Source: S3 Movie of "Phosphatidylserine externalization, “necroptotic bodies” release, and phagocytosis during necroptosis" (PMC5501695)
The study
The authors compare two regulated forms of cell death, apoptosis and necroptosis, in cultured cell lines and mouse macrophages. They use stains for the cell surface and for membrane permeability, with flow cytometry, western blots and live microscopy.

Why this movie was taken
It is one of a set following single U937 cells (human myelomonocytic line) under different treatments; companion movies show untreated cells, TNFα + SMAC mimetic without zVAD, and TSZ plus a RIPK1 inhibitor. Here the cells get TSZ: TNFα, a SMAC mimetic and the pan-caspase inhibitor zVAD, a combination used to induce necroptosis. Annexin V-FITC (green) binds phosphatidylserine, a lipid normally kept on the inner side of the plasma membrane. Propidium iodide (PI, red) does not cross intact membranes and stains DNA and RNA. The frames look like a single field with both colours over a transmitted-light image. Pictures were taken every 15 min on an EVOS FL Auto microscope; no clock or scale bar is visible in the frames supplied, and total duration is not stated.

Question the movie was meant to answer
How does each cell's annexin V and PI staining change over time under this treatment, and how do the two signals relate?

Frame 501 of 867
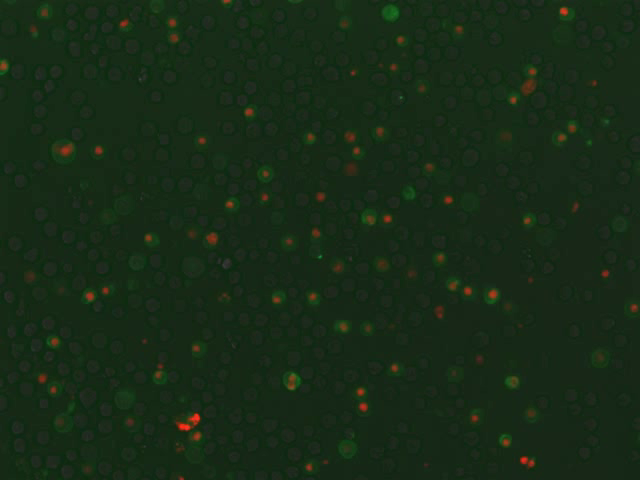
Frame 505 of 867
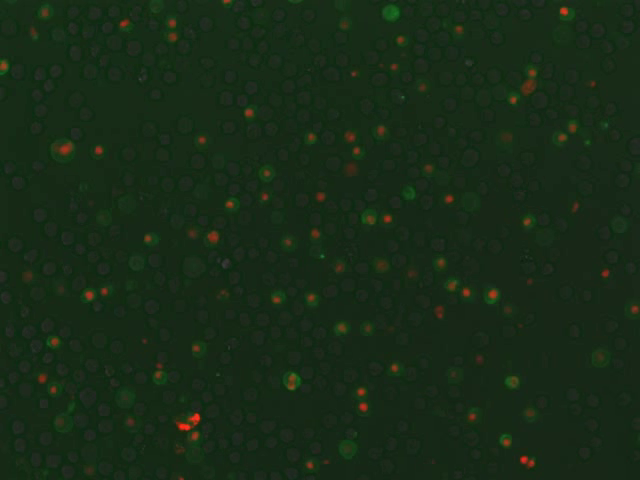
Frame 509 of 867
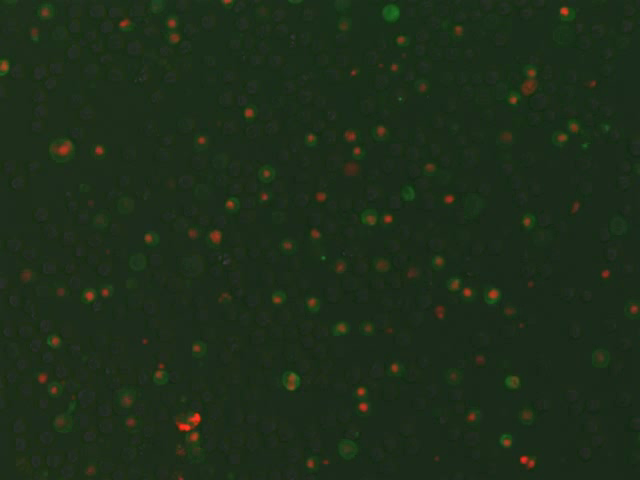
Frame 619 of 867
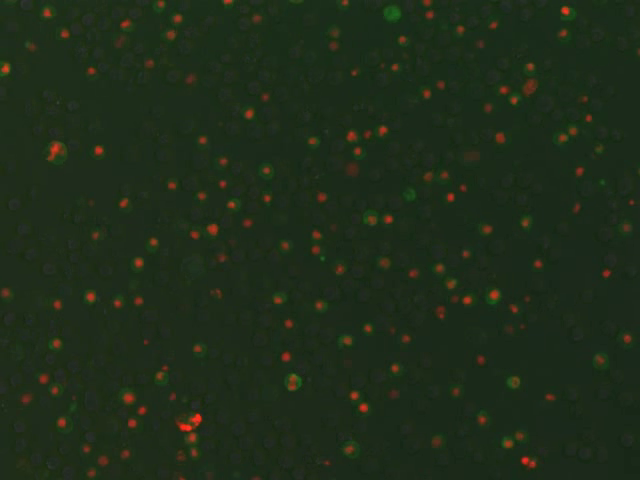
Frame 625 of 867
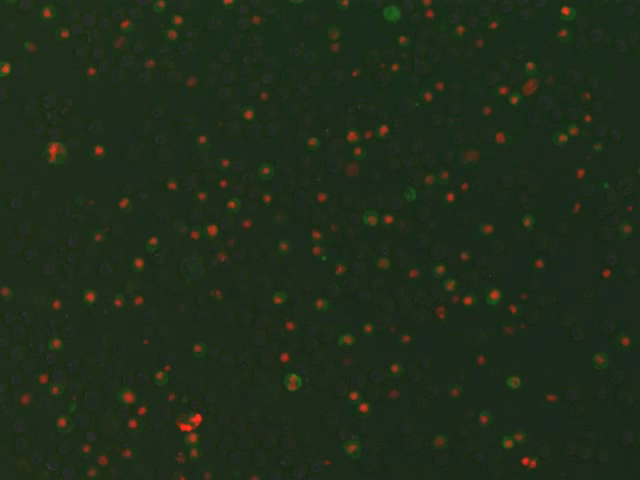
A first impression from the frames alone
Later deaths show PI-stained nuclei with little annexin V, unlike the first deaths. In the frames, early ruptures have bright annexin V outlines around PI-stained nuclei, while most late ones appear as compact PI bodies with almost no annexin V. By the earlier counts, annexin V was clearly first in 24 of 27 cells in frames 285-393, 12 of 53 in 501-619, and in none of 144 after that. Established corpses keep most of their annexin V, so bleaching of bound stain is not enough to explain it. A real change in how late cells die (brief or no phosphatidylserine exposure, or shed membrane) and depletion of free annexin V by the many corpses remain open. Annexin V present late around a ruptured cell should also reach the inner leaflet, so its near absence there favours probe shortage or membrane loss over a simple lack of exposure (inference).

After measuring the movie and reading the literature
Late-dying cells look unlabelled, probably because dye ran out
In a movie of cells dying by necroptosis, later deaths bind far less annexin V than early ones, but the paper's own flow cytometry finds almost all late-dead cells of this line annexin-positive, so a shortage of stain in the dish is likelier than a new way of dying, although free stain was never measured.

When U937 cells die by necroptosis they first show phosphatidylserine, which annexin V binds, and then let PI in. The first reader noticed that this order seems to vanish late in the TSZ movie. The decline is real: 79 of 118 early deaths (frames 289-625) but only 8 of 127 later ones carry a ring above 8 units after PI entry, and cells visibly annexin-positive beforehand fall from 74% to none. It is a graded decline. Averaging shows that even the last cells have a faint ring at a similar radius, stepping up when PI enters.

What is untested is the cause: nobody added fresh stain or measured what was left. Shortage of stain is still the best reading. The strongest evidence is independent. In the paper's flow cytometry of TSZ-treated U937 cells, 83.5% are positive for both dyes at 7 h and 0.37% for PI alone (S6 Fig D), so late-dead cells do have reachable phosphatidylserine. In the RIPK1-inhibitor movie, with few deaths, 8 of 17 late deaths are bright at the same frames, against 8 of 127 here, so elapsed time is not enough, although those deaths may be of another kind. In the apoptosis movie, where many cells die late, the fall returns, 12 of 21 to 4 of 19. Old corpses keep most of their ring, so bleaching and display gain are poor explanations.

Several measurements cut the other way. Total green in the field levels off at about 249k, but the summed rings of tracked corpses still rise, 668 to 1109 between frames 505 and 853; binding slows rather than stops, and red overlay hides some green. The medium's background falls no more than in untreated cells. The apoptosis movie levels off at a lower total than the other two movies reach. L929 cells do become PI-positive and annexin-low in flow, 52.3% at 4.5 h, and the text notes weaker annexin V in triple-positive cells. Flow after rupture also cannot say how long phosphatidylserine was exposed before it. About one chance in five remains for a truly shorter or weaker exposure in late deaths.

The claim covers this one TSZ movie. The paper does not, in the parts I read, compare early with late deaths; its Fig 1F crops end near frame 561, before the annexin-poor phase, and their labels disagree with the stated 15-minute interval. The practical message is modest: 'PI without annexin' late in a long recording should not be called a different death mode until fresh probe is added.

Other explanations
A. Real change: late cells expose PS only briefly, or lose PS membrane as vesicles. About 23%. For: L929 TSZ flow, PI+A5-low 10.0, 19.2, 52.3% at 1.5, 3, 4.5 h; text says A5 is lower in triple-positive cells; U937 TSZ releases more vesicles than controls (Fig 4I); shorter lead in late cells. Against: PI+A5- U937 cells are 0.37% at 7 h; single movie cells do not lose their ring on PI entry; S2 shows the same decline. Flow after rupture also reads the inner leaflet, so it speaks against membrane loss but not against a shorter exposure BEFORE rupture. Low probe also slows binding and would shorten the apparent lead (inference). A mixture is possible.
B. Bleaching of FITC: about 3% as main cause. Old corpses lose only about 10-20%; nec1s late deaths are bright.
C. Red over green mixing and compression: about 3%. Darkens cores and field totals; ring deficit precedes PI.
D. Sequential subpopulations with different PS or size: about 3%. Does not predict the loss of all new bright objects.

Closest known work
PMC5501695 (source; opened): nearest. Same cells and dyes; A5 before PI, lower A5 in PI+ cells, PI+A5-low L929 cells, PI+A5- U937 cells rare to 7 h. Left as new: only the counted early-versus-late decline in S3 Movie, read as a probable reagent limit.
PMC6551822 (opened): authors' commentary; PS exposure and vesicles, nothing on late deaths.
PMC5261025 (passages opened): continuous imaging with annexin V down to 0.25 ug/ml, about 10-fold below flow practice; no depletion test in passages read.
PMC2653547 (abstract only): membrane voltage changes annexin V binding.
Probe depletion was not found described in searches 22, 32, 37; exhaustion of a limited ligand is general knowledge.

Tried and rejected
First combined tracking script returned no output; simplified and rerun (13-15). Withdrawn: Fig 2C-D as evidence for few PI+A5- cells, because S2 Fig shows gating on A5+. Weakened: 'bound annexin is capped', because corpse annuli keep gaining. Display gain change at frames 509-625: rejected, old corpse rings steady. Green background as free-probe gauge: uninformative. Shrunken late membranes: not seen. Excluding red pixels from totals: also falls, but removes area as corpses grow, so not decisive.

